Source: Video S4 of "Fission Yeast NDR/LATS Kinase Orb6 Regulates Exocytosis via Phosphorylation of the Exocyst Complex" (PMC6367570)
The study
The authors switch off Orb6 in living Schizosaccharomyces pombe and test what the kinase does in cell polarity and growth, and whether this depends on Gef1, an activator of the polarity GTPase Cdc42. The orb6-as2 allele makes the kinase sensitive to the drug 3-BrB-PP1; gef1Δ cells lack Gef1.

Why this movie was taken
It compares interphase cells of three strains, all given 3-BrB-PP1 1 h before imaging began. Labelled panels, left to right: wild-type (orb6+, drug control), orb6-as2, and gef1Δ orb6-as2. The single marker is CRIB-3mCitrine, a reporter of active Cdc42 (Cdc42-GTP). The display is greyscale and appears inverted, so darker should mean more signal. Spinning-disk confocal, maximum projections of 11 planes 0.7 µm apart, 25°C. One frame every 4 min, stated total 96 min (24 frames in the file). No clock or scale bar is visible in the frames shown.

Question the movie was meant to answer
Over time, what happens to cell length, cell width and the position of the reporter in each strain, and do the strains differ?

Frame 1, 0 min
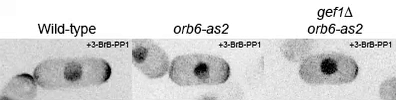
Fission yeast grows as a rod by adding membrane and wall only at its tips, and Cdc42 chooses where. The activators Scd1 and Gef1 load Cdc42 with GTP, and Cdc42-GTP then directs actin cables and exocytosis to that patch of cortex. In earlier work, active Cdc42 oscillated between the two tips, and Orb6 kept Gef1 off the cell sides by phosphorylating it so that a 14-3-3 protein holds it in the cytoplasm. Inhibiting Orb6 should therefore free Gef1 to activate Cdc42 in the wrong places, and deleting Gef1 tests whether it is needed for that.

With an hour of drug already given, all three cells are still rods with polarised Cdc42. The wild-type cell has a strong CRIB cap at one tip and a much weaker one at the other, and its neighbour also carries a dense cap, so the drug alone does not abolish polarity. The orb6-as2 cell has a fainter cap at one tip and a trace at the other, while gef1Δ orb6-as2 keeps a small, thin cap at one tip. Neither mutant shows a clear lateral patch yet. One time point cannot separate weakened activation from a low phase of oscillation. The nuclear signal is probably reporter accumulating there, not cortical Cdc42 activity. Both mutant cells start shorter than the wild-type one, so each must be compared with itself.

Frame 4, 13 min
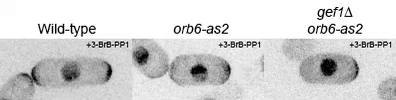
The wild-type cell is now activating Cdc42 at both tips. Its weak tip builds a dense CRIB cap, most clearly by 8 to 13 min, while the strong tip keeps a somewhat lighter one. That fits two tips sharing a limited pool of Cdc42 regulators, although a frame every 4 min is too coarse to follow oscillations with a period of several minutes. The cell lengthens slightly, mainly at the newly active end, as expected if exocytosis follows Cdc42-GTP there.

The orb6-as2 cell keeps its cap at one tip, slightly stronger by 8 to 13 min, with only a trace at the other. The gef1Δ orb6-as2 cap fades at 4 min, returns off-centre at 8 min and spans more of the tip by 13 min, so its small size at the start was partly a passing state. Without Gef1, Scd1 probably sustains it. Neither mutant measurably elongates, widens or forms a clear lateral patch, so ectopic activation through Gef1 is not yet evident.

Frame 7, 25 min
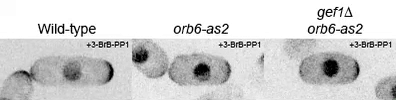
The wild-type cell moves from two active tips back to one dominant tip. The tip touching its neighbour, which had built a cap by 13 min, loses most of its CRIB from 17 min and stays weak through 25 min. The free tip, dominant from the start, becomes denser again as its partner fades. This opposite movement supports competition for shared Cdc42 regulators, but a single rise and fall does not establish a period. The cell lengthens by about 2% with little change in width, so growth continues at a modest rate.

The orb6-as2 cap peaks as a tight band at 17 min, then becomes fainter and patchy, spreading toward the tip's shoulders. A faint mark on the side near the nucleus at 25 min could be early ectopic Cdc42 activation, but it is close to noise and must persist to count. In gef1Δ orb6-as2, the cap thins at 17 min and then strengthens clearly at the same tip by 21 min, so Gef1 is dispensable for that site, probably because Scd1 maintains it. That cell also becomes about 2% longer and 4% wider between 17 and 25 min, which could be slight swelling or a small change of focus. The orb6-as2 cell changes neither length nor width clearly.

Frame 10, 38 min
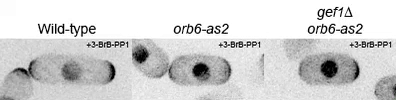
The wild-type cell has returned to two active tips. The tip touching its neighbour, weak since about 17 min, regains CRIB as faint patches at 29 min that become a dense, curved cap by 38 min. The free tip keeps its dense cap throughout. One tip's recovery therefore does not require the other's collapse, so competition for Cdc42 regulators is probably partial, with delayed inhibition as a possible cause of each tip's rise and fall. The cell gains a further 4 to 5% in length, at both ends, while keeping its width.

The orb6-as2 cell keeps a thin, fluctuating band at its usual tip, and its other tip wakes up: small CRIB spots appear there at 29 min and are nearly as dense as the usual band by 38 min, though they cover less cortex. Losing Orb6 activity therefore has not removed the second tip's ability to activate Cdc42. The side mark suspected at 25 min is faint and does not strengthen, so it should not count as ectopic activation. In gef1Δ orb6-as2, the cap thins slightly around 33 min and strengthens again at the same tip by 38 min, so Cdc42 activity there still fluctuates without Gef1. Neither mutant measurably elongates or widens in this interval, so a tip cap alone is not giving visible growth on this timescale.

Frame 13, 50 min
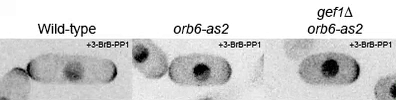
The wild-type cell keeps Cdc42 active at both tips, but the two caps now move in opposite directions. The tip touching its neighbour is dense at 42 min, weakens at 46 min and is strong again by 50 min, while the free-tip cap shrinks to its thinnest yet at 50 min without collapsing. The contact tip briefly becomes the stronger one, which supports partial competition for shared regulators. The cell gains about 4% in length, shared between both ends, without clearly widening, so exocytosis probably continues at both tips while the balance shifts.

The orb6-as2 cell holds two weak sites rather than one. Its usual band is thin and patchy, and the small CRIB focus at the other tip matches it in density at 42 and 46 min before easing slightly by 50 min. The cell still neither elongates nor widens. A tiny mark on its side below the nucleus at 46 to 50 min is too close to noise to call ectopic activation. Its nuclear reporter occupies a shifting part of the nucleus beside a paler region, probably the nucleolus, as the nucleus turns; this is not a change in cortical Cdc42.

In gef1Δ orb6-as2, the cap shifts within the same tip at 42 min, narrows at 46 min and broadens by 50 min. Gef1 is therefore not needed for this local movement, but the cell still does not measurably grow.

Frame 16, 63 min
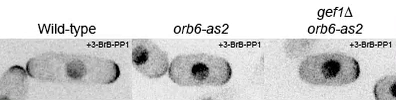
The wild-type cell shifts its active Cdc42 toward one end again. The tip touching its neighbour loses much of its dense CRIB cap, is faintest at about 54 to 58 min and partly recovers its density by 63 min, while the free tip builds a thicker cap. The cell lengthens by about 3 to 4%, mostly at that free tip and without clear widening. This is what Cdc42-directed exocytosis would predict, but one interval without fixed landmarks cannot exclude a small shift of the whole cell.

The orb6-as2 cell briefly tips its bias the other way. At 54 min its usual cap breaks into faint patches while CRIB gathers on the shoulder of the opposite tip, more densely than at the usual one; by 58 min that patch has faded, and the usual band is denser again by 63 min. Coming after weaker activity at that same tip, this suggests that the second tip can activate Cdc42 repeatedly but holds no stable cap. Length is unchanged, and any widening is within measurement error.

The gef1Δ orb6-as2 cap shifts within the same tip and becomes patchier by 63 min, though it stays strong. The opposite tip stays inactive, and the cell neither measurably lengthens nor widens.

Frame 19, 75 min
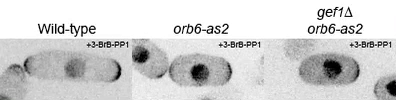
The wild-type cell returns to strong Cdc42 activity at both tips, with the two ends again trading strength. The tip touching its neighbour rebuilds a dense CRIB cap at 67 to 71 min, centred on one shoulder by 71 min, while the free-tip cap loses about a third of its signal but stays active. By 75 min the contact-tip cap thins and the free tip thickens again. This opposite movement fits partial competition for shared regulators. The cell lengthens by about 3 to 4%, at least as much at the recovered tip as at the free one, without clear widening. That is compatible with Cdc42-directed exocytosis at both tips, though the match between cap strength and growth is loose.

In orb6-as2, the usual band thins around 71 min and stands as small cortical patches by 75 min. The opposite tip stays faint, so its brief activation at 54 min has not recurred. In gef1Δ orb6-as2, CRIB concentrates on one part of the tip at 67 min, spreads across it by 71 min, then thins sharply by 75 min; earlier recoveries suggest a low phase rather than lost polarity. Neither mutant measurably lengthens or widens in this interval, and neither forms a convincing side patch.

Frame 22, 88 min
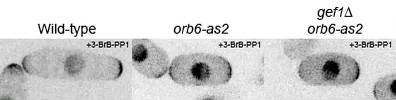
The wild-type cell keeps both tips active, then shifts its balance toward the free tip because the other one weakens. The tip touching its neighbour holds a dense CRIB cap through 83 min and fades clearly by 88 min, while the free-tip cap thins slightly by 83 min and then holds about the same strength. The free tip therefore gains share without a clear gain of its own, so this interval alone does not show competition; the contact tip could be switching itself down through local inhibition. The cell lengthens by about 3 to 4%, at both ends and without clear widening, so growth continues while the balance shifts.

In orb6-as2, CRIB gathers on one shoulder of the usual tip at 79 min, then returns to a thin band. The opposite tip lights up at 83 min to about the same strength as the usual one, but fades again by 88 min, so it activates Cdc42 without sustaining a cap.

The gef1Δ orb6-as2 cap moves from one shoulder at 79 min to the other at 83 min, then becomes more compact by 88 min. That supports fluctuation rather than lost polarity, probably sustained by Scd1. Neither mutant measurably elongates or widens in this interval, or forms a lasting side patch.

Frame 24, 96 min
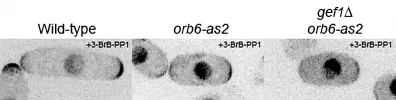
The wild-type cell ends with its Cdc42 activity weighted toward the free tip. Both caps strengthen at 92 min; by 96 min the tip touching its neighbour has dropped to a faint rim, while the free tip stays dense. The joint rise shows that the tips can gain together, and the loss at one end alone suggests that competition for regulators is only part of the control, with local inhibition a possible second part. The cell lengthens by about another 2%, at both ends and without clear widening; since the start it has grown by about a third.

In orb6-as2, the opposite tip strengthens again at 92 min, almost matching the usual one, but fades, and the usual band gathers densely on one shoulder by 96 min. A faint side mark beside the nucleus at 96 min appears too late to test for persistence. The gef1Δ orb6-as2 cap holds at 92 min, then almost vanishes, probably another low phase.

Neither mutant measurably elongates, so losing Gef1 does not restore growth in this cell. Slow widening could escape these short comparisons and needs measurement over the whole movie and across many cells.

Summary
Cdc42-GTP marks the cortex where fission yeast builds membrane and wall, and wild-type growth stayed at these tip zones. The wild-type cell grew at both ends for 96 min, lengthening by about a third at constant width. Its free tip kept a dense CRIB cap almost throughout, thinnest at about 50 min. The tip facing its neighbour rose and fell repeatedly: up at 13 min, weak from 17 to 33 min, strong at 38 to 50 and 67 to 71 min, and weak again at 96 min. Over the movie the two caps tended to move in opposite directions, with some joint rises. The orb6-as2 cell kept a fluctuating band at one tip, and its other tip lit up weakly from 38 to 54 min and again at 83 and 92 min without holding a cap. The gef1Δ orb6-as2 cell used one tip, most strongly from about 42 to 63 min and barely at 96 min. Both mutants nearly stopped elongating, whether Gef1 was present or not.

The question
Partly answered. The wild-type cell lengthens by about 33%, while each mutant gains only 3 to 4%. Wild-type width stays constant to within about 2%. By the same measures the mutants widen slightly, about 2 to 5% in orb6-as2 and 4 to 7% in gef1Δ orb6-as2, so slow widening is likely but small in these single cells, and removing Gef1 does not prevent it. CRIB remains at tips in all three: at both tips with shifting dominance in wild-type, at both but unequally and unstably in orb6-as2, and at one tip in gef1Δ orb6-as2. No lasting side patch forms. The growth difference from wild-type is clear and does not need Gef1, but one cell per strain, without drug-treated gef1Δ alone, cannot establish strain effects.

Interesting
The mutants hold active Cdc42 at a tip without clear elongation, for example gef1Δ orb6-as2 at 50 min. Orb6 inhibition probably blocks a step downstream or parallel. In companion movies of the same study, the wall synthase Bgs4 leaves the tips of drug-treated orb6-as2 cells with or without Gef1, and tip signal of the exocyst proteins Sec3 and Sec5 fades in orb6-as2, so failing delivery is a good candidate. Orb6 is also known to support growth separately from Cdc42, through the RNA-binding protein Sts5 [PMC5011436]. I am moderately confident of the uncoupling, less of its cause. Imaging exocyst and wall synthases alongside CRIB in the same cells, with drug washout, would test it.

The wild-type ends advance by similar amounts from 0 to 25 min, when their caps differ about twofold, although the free end advances more from 50 to 63 min. Growth may average Cdc42 activity over time or need only a low threshold, though drift or pushing on the neighbour could mislead. In other work, scd1Δ cells grew in a polarised way without detectable CRIB at their tips [PMC6080602], so cap brightness need not set growth rate. Isolated cells with wall landmarks and faster imaging would tell.

Nuclear CRIB looks stronger in both mutants throughout, but their cytoplasm looks brighter too. Relative to cytoplasm, the nucleus is clearly brighter than wild-type only in orb6-as2, and the mutant nuclei are partly saturated in the display. Reduced cortical binding, expression or display scaling could each explain it, so confidence is low. Total and nuclear fluorescence should be quantified before and after drug addition.

